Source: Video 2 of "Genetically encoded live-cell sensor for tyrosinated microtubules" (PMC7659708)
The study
The authors select a small binder protein (A1aY1) against the tyrosine-ending tail of α-tubulin, fuse it to fluorescent proteins, and test whether it can serve as a sensor for tyrosinated microtubules in living cells and whether it affects microtubule behaviour.

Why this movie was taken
It belongs to the tests of microtubule growth in cells carrying the sensor. Human U2OS cells stably expressing the red sensor TagRFP-T_A1aY1 (shown in gray, labels microtubules) were transiently transfected with EB3-GFP (green, an end-binding protein used to mark growing microtubule plus ends). No drug is mentioned for this movie. Live imaging was by TIRF microscopy in a single plane at 37°C; the methods give 3 s between frames for EB3 imaging. The right panel shows the cell with a yellow box; the left panel appears to be the boxed region enlarged. The printed clock (minutes:seconds) runs from 00:00 to 10:00. Scale bar 5 µm (right panel).

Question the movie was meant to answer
How do microtubules and EB3-GFP-marked ends behave over time in a cell expressing the sensor?

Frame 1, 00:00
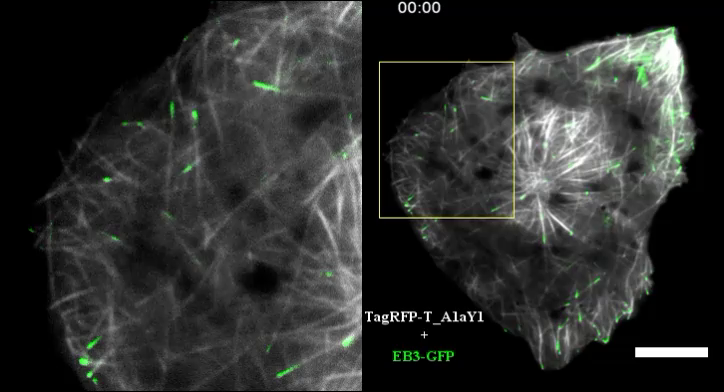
This U2OS cell builds its interphase microtubule array from αβ-tubulin dimers, with most plus ends pointing outward. As known from other work, each plus end switches between growth and shrinkage: incoming GTP-tubulin forms a stabilising cap, EB3 binds that region, and the comet disappears when growth stops. New α-tubulin usually carries its C-terminal tyrosine, which carboxypeptidases can remove from long-lived polymer and a ligase can restore on free dimers. TagRFP-T_A1aY1 binds that tyrosinated tail, so the experiment asks whether microtubules still grow and turn over while wearing the sensor.

At the start, the cell holds an extensive tyrosinated network: sensor-labelled microtubules radiate from a central focus, probably the centrosome, while thinner, curved and crossing ones fill the flat periphery. EB3 sits as short streaks, some clearly capping filament ends below the aster and others clustered at the cell margin, which suggests many ends are growing, though one frame cannot show movement. In one corner, microtubules crowd into dense bundles and EB3 forms longer, broader patches, perhaps overlapping comets or some lattice binding from overexpression. Because TIRF lights only the layer near the coverslip, dim or interrupted microtubules may simply rise out of reach rather than lack tyrosine.

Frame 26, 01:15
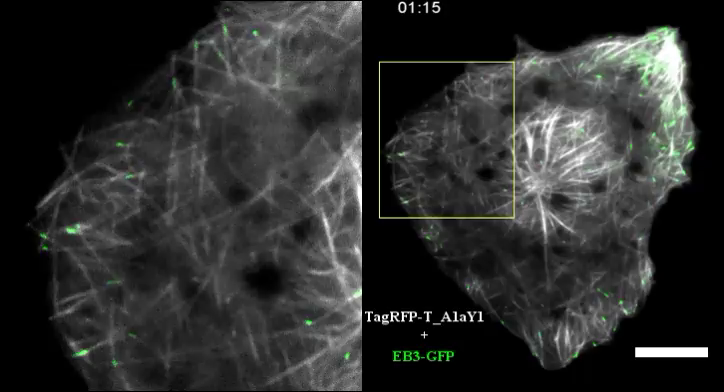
Microtubules wearing the sensor are still polymerising, and the movement missing from the first frame is now visible. Near the upper margin of the enlarged region, one EB3 comet advances steadily outward over the first 24 s, with a sensor-labelled filament continuous behind it. This fits a plus end adding tubulin at its tip while EB3 leaves the older lattice as its GTP cap matures, and A1aY1 marks the tyrosinated polymer left behind. Below the aster, the EB3 that capped a thick filament runs off its tip and outward until about 00:27, and a thin labelled microtubule now reaches farther toward the periphery along that path.

From about 00:36 to 00:51 several comets converge on one stretch of the outer lobe's margin, then few remain by 01:15. Those ends probably paused or underwent catastrophe at the cortex, although bleaching or leaving the TIRF layer could also remove them; EB3 falls much more in this region than in the rest of the cell, which argues against bleaching alone. The aster and bundled corner persist while peripheral filaments change arrangement, so turnover remodels the edge within an enduring array.

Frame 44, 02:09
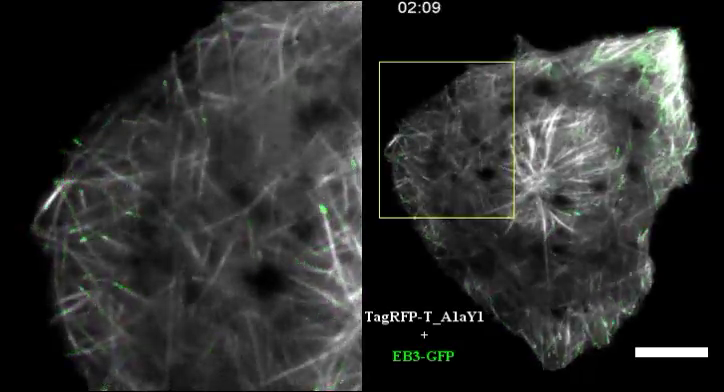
Growing microtubules in the outer lobe are now following the cell edge instead of stopping at it. From about 01:24, one EB3 comet runs along the margin, parallel to the membrane, for at least 18 s. Its plus end has probably been deflected by the cortex or guided along a neighbouring microtubule, so reaching the edge need not end growth, which tempers my earlier emphasis on pausing or catastrophe there. A second comet, growing outward, reaches the inner end of a marginal bundle around 02:00, and by 02:09 that bundle carries much stronger A1aY1 signal. Newly added tyrosinated polymer packed alongside older filaments would explain this, although sliding or bending closer to the coverslip could too.

Deeper inside, another comet advances steadily toward the edge, and EB3 caps a bright filament at the aster's border. Plus ends therefore keep polymerising in several regions while the sensor decorates the lattice, and the aster itself persists.

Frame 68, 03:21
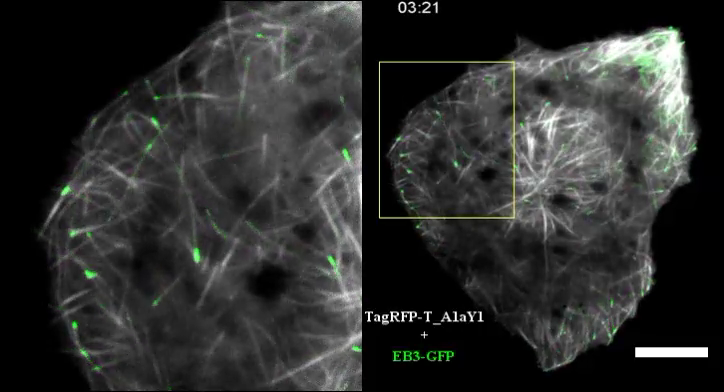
Plus ends in the interior are sustaining long growth runs and laying new tyrosinated lattice across the lobe. One EB3 comet heads outward from 02:21, appears to stall between 02:33 and 02:45, then advances faster until 03:21, trailing a thin, sensor-labelled filament. An end that slows and resumes has probably kept or rebuilt its GTP cap. Nearer the upper margin, another comet moves outward with labelled polymer behind it. A bright comet at the opposite, inner end of the long filament suggests inward growth too. Since a microtubule has one fast-growing plus end, this is probably two antiparallel microtubules sharing a track.

The marginal bundle, strong and bowed along the edge through 02:48, loses more than half its A1aY1 signal by 03:09 and straightens, leaving a thin filament that still reaches the margin, so its gain was temporary. From 03:12 EB3 gathers at its inner end. Some filaments have probably shortened, separated or lifted away; bleaching alone would not be so local. The aster is more finely drawn but keeps its radial order, with filaments still converging on the same focus.

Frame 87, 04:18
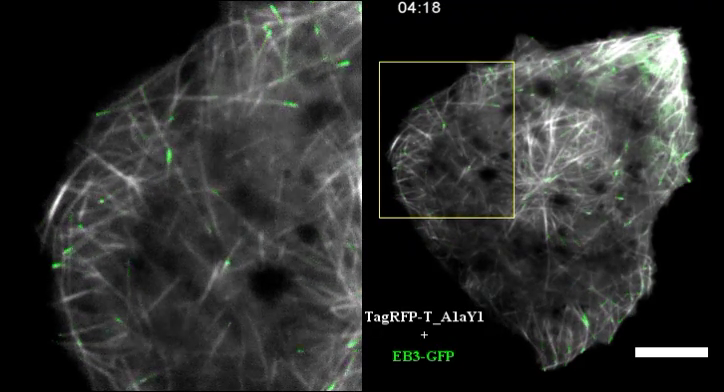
Plus-end growth is rebuilding the marginal bundle that had faded, and it is also extending microtubules inward, away from the edge. An EB3 comet starts at the bundle's inner end and creeps along it from 03:21 to 03:48. A1aY1 signal rises sharply behind it, stays strong, and no comet remains there by 04:00. This supports added tyrosinated polymer, although such a jump probably needs more than one new microtubule: tighter packing or bending toward the coverslip may contribute.

Near the upper margin, another comet moves steadily inward from 03:39 to 04:18, covering roughly 1.3 µm by the scale bar, with continuous sensor-labelled lattice behind it. Comets also appear at the track's outer end, which strengthens the case for antiparallel microtubules sharing it.

Growth stops elsewhere: the bright comet at the long interior filament's inner end barely advances, weakens by 03:39 and is gone by 03:48. That end probably lost its GTP cap, but leaving the TIRF layer is possible. Individual ends therefore start and stop while the aster persists.

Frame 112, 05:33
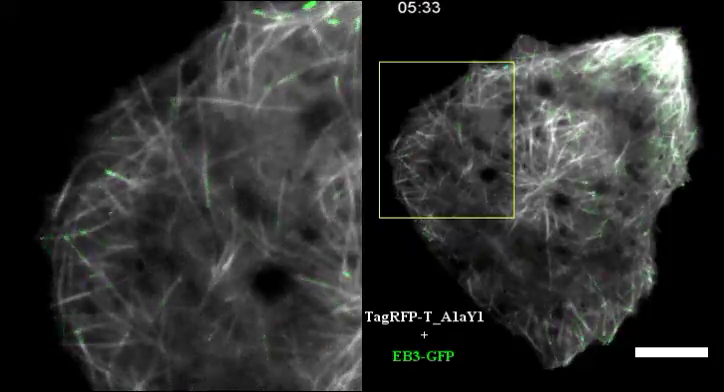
Growing plus ends are carrying tyrosinated polymer both inward and outward, while the marginal bundle breaks up again. In the interior, an EB3 comet seen at 04:54 runs away from the upper margin until 05:33, covering about 1.6 µm by the printed scale bar, with a sensor-labelled filament continuous behind it. It moves fastest at first, then its advance slows and EB3 fades together, as expected if slower GTP-tubulin addition leaves a shorter cap. In the outer lobe, other comets head for the edge along labelled filaments, one of them from 05:09 to 05:33.

Another plus end grows out of the short, bright interior bundle from 04:18, extending it by about 1.1 µm, and loses its comet abruptly between 04:57 and 05:00, probably through pausing or catastrophe. The inward comet near the upper margin also vanishes by 04:30, yet its track persists through 05:33, so losing EB3 there did not bring visible disassembly.

The marginal bundle dims sharply by 04:42 and is thin by 05:33. This second rise and fall favours repeated assembly and dispersal, though bending out of the TIRF layer remains possible.

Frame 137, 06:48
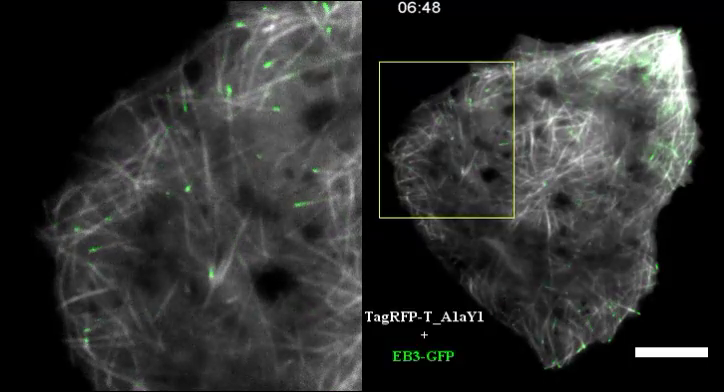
Individual plus ends continue to turn over, and here one track shows loss followed by regrowth. In the interior, the microtubule that grew away from the upper margin loses its EB3 by 05:45, yet its sensor-labelled shaft remains through 06:48. That end probably paused or was stabilised, since catastrophe would normally remove much of it within this time.

The horizontal track near the upper margin behaves differently. Its inner portion disappears within seconds at about 05:45, as expected after catastrophe, and from 05:54 a comet caps the inner end of the shorter, bright segment. EB3 then advances about 0.9 µm by the printed scale bar until 06:21, re-extending the track, which suggests rescue or another microtubule following the same path. The comet is lost by 06:27 and the inner portion fades again, but by 06:48 a new comet heads inward along it, so this path is reused rather than abandoned.

In the outer lobe, one comet moves outward along a labelled filament from 05:36, slows by 05:57, and EB3 on that path reaches the margin by about 06:12. By 06:48 more filaments cross the aster and its radial order is weaker, although many still converge on the same focus; filament contrast has fallen across the cell, so TIRF depth probably contributes.

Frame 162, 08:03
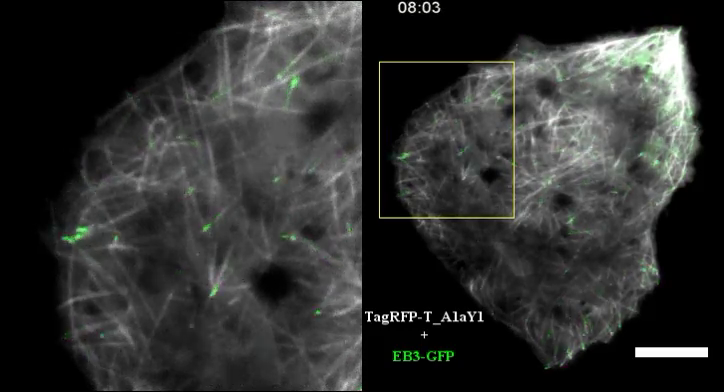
Microtubules in the outer lobe are now bending as well as growing. Where fairly straight, crossing filaments lay at 07:24, sensor-labelled polymer forms a small closed loop by 07:39, which persists to 08:03; EB3 sits at its base from 07:30 to 07:42, so growth may have fed the curve. A wider loop nearer the margin appears only in the 08:03 frame, too briefly to count as a lasting change. Stiff polymer needs force to curl this tightly, probably from plus ends pushing against an obstacle, motors driving the lattice, or actin flow; the movie cannot separate these. In epithelial cells, dynein pulling toward temporary pinning points makes such local bends [PMC4790857].

At the lobe's outer edge, separate EB3 spots at 07:39 merge into a crowded patch by 07:51 that stretches outward toward the margin by 08:03, probably several plus ends growing together to the edge. EB3 also recurs at the inner tip of the short interior bundle, suggesting repeated growth there.

One interior EB3 spot stays almost fixed from 06:48 to 08:03, although its brightness varies. It may mark a stalled end, a lattice repair site or an EB3 cluster, so not every EB3 spot reports an advancing tip.

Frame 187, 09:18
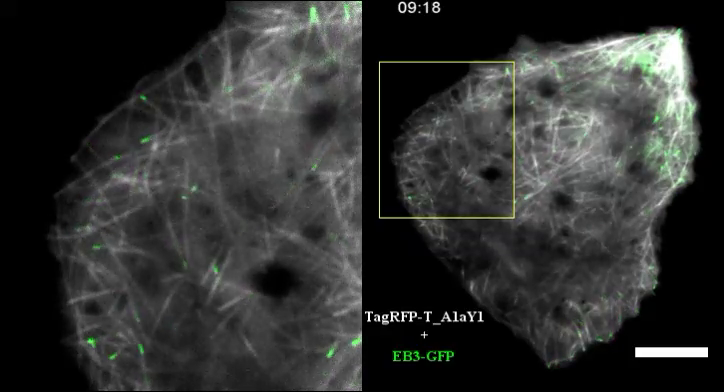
The bent microtubules in the outer lobe did not hold their shape. The wider loop is already absent at 08:06, and the small one opens between 08:27 and 08:42, leaving crossing, mostly straighter filaments. The bending force probably eased, as when a pinned filament is released, or the curled polymer disassembled.

At the lobe's edge, the crowded EB3 patch shrinks abruptly by 08:15 and is gone by 08:45, while sensor-labelled polymer remains there. The converging ends probably ran out of room and lost their caps without immediate collapse.

Inside, another end creeps only about 0.8 µm by the printed scale bar between 08:03 and 08:54, with EB3 drawn out weakly along its filament. It meets a faster end descending from the margin side, then the slow filament is gone by 09:06 while the other stays, consistent with catastrophe after sluggish growth.

The almost fixed EB3 spot still recurs at the same place through 09:18, so it does not behave like an advancing tip. New comets capping filaments near the upper margin by 09:18 suggest that growth has restarted there.

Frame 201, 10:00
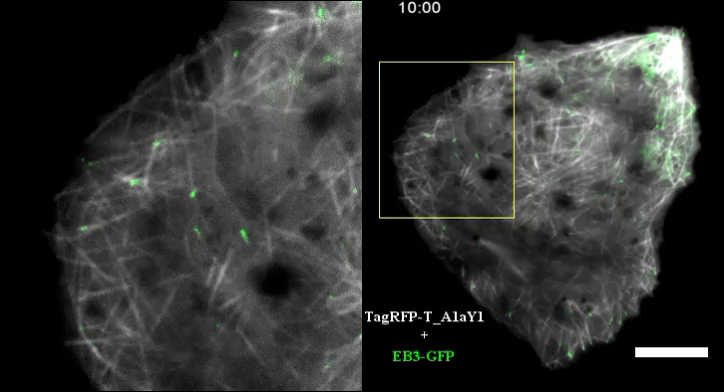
Microtubules are still growing after ten minutes wearing the sensor. EB3 at the inner tip of the short interior bundle barely advances until 09:45, then moves about 0.8 µm by the printed scale bar away from it by 10:00, probably as a plus end leaves a slow or paused state, though a second comet could have taken over.

The comets near the upper margin at 09:18 weaken within seconds, so that restart was mostly brief. EB3 is at a low across the enlarged region by 09:30–09:33 while the rest of the cell keeps its signal, so a whole-cell focus change is an unlikely cause and growth there probably lapsed before recovering by 09:48. In the outer lobe, an angular, strongly A1aY1-labelled filament persists, with EB3 at both corners by 10:00, suggesting ends arriving at crossings or along a bundle.

The almost fixed EB3 spot brightens at the tip of a thin labelled filament, which makes a stalled, capped end more plausible than I suggested.

Sensor-decorated microtubules therefore still grow, pause and disappear, but showing that their dynamics are unaltered requires cells lacking the sensor.

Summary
This U2OS cell maintains its microtubule array while individual filaments turn over. Plus ends add tubulin beneath an EB3-marked cap, and TagRFP-T_A1aY1 labels the tyrosinated lattice left behind. At 00:00 an aster, probably centrosomal, lies inside a network of thinner peripheral microtubules. By 01:15 EB3 comets have advanced outward with labelled polymer behind them, and from 01:24 one follows the cell margin. Plus ends also grow inward, at 03:39–04:18 and 04:54–05:33. A marginal bundle brightens around 02:09 and again by 03:48, fading each time, probably through repeated assembly and dispersal. One track loses its inner portion at about 05:45 and regrows from 05:54 to 06:21, as expected for catastrophe then rescue. When comets vanish, some shafts persist (05:45–06:48), as after a pause, while others disappear (by 09:06), consistent with catastrophe or leaving the TIRF layer. A small loop forms in the outer lobe by 07:39 and opens by 08:42. The aster's radial order weakens gradually after 05:33, and EB3 still marks ends at 10:00.

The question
The movie answers it partly. Microtubules carrying the sensor still grow: EB3 comets advance with continuous A1aY1-labelled lattice behind them at 00:00–00:24, 02:21–03:21, 03:39–04:18 and 04:54–05:33. They also stop (05:00, 05:45), appear to be rescued (05:54), and disappear (08:54–09:06), and an end appears to resume growth by 10:00. The sensor therefore does not freeze the array. The movie cannot show that growth speed or catastrophe frequency is normal, because it follows one cell, has no sensor-free control, and TIRF depth can mimic loss. By the printed bar and clock, clear comets advance at only about 2–4 µm/min, against 11–13 µm/min averages for EB3 in other U2OS studies [PMC4911123, PMC3404095]. The bar probably understates length: it makes the cell only about 21 µm wide and filaments in the enlargement narrower than light can resolve, so this is not evidence that the sensor slows growth. EB3 overexpression may also alter dynamics.

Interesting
The central aster, sharply radial until 05:33, is increasingly crossed by other filaments, though many still converge on its focus at 08:03 and fewer at 10:00. Microtubules may have been released from the centrosome, or the focus may have moved above the TIRF layer; filament contrast falls elsewhere in the cell too, which favours a depth contribution. I am confident of the change but not its cause. Confocal stacks with a centrosome marker, in cells with and without sensor, would separate these.

Outer-lobe polymer forms a tight small loop at 07:39–08:03, then opens; a wider loop appears only in the 08:03 frame. Compression by growth, motors or actin flow could bend it. Dynein pulling against temporary pinning points bends microtubules in epithelial cells, and release relaxes them [PMC4790857]. I am fairly sure of the small loop and unsure of the force. Image actin alongside, and inhibit myosin or dynein acutely.

One interior EB3 spot hardly moves from 06:48 to 09:18, then brightens at a filament tip by 10:00. A stalled, capped end is plausible; a repair site or EB3 aggregate is possible. My confidence is low to moderate. Photobleaching EB3 would test its exchange, and endogenously tagged EB3 would test for overexpression artefact.

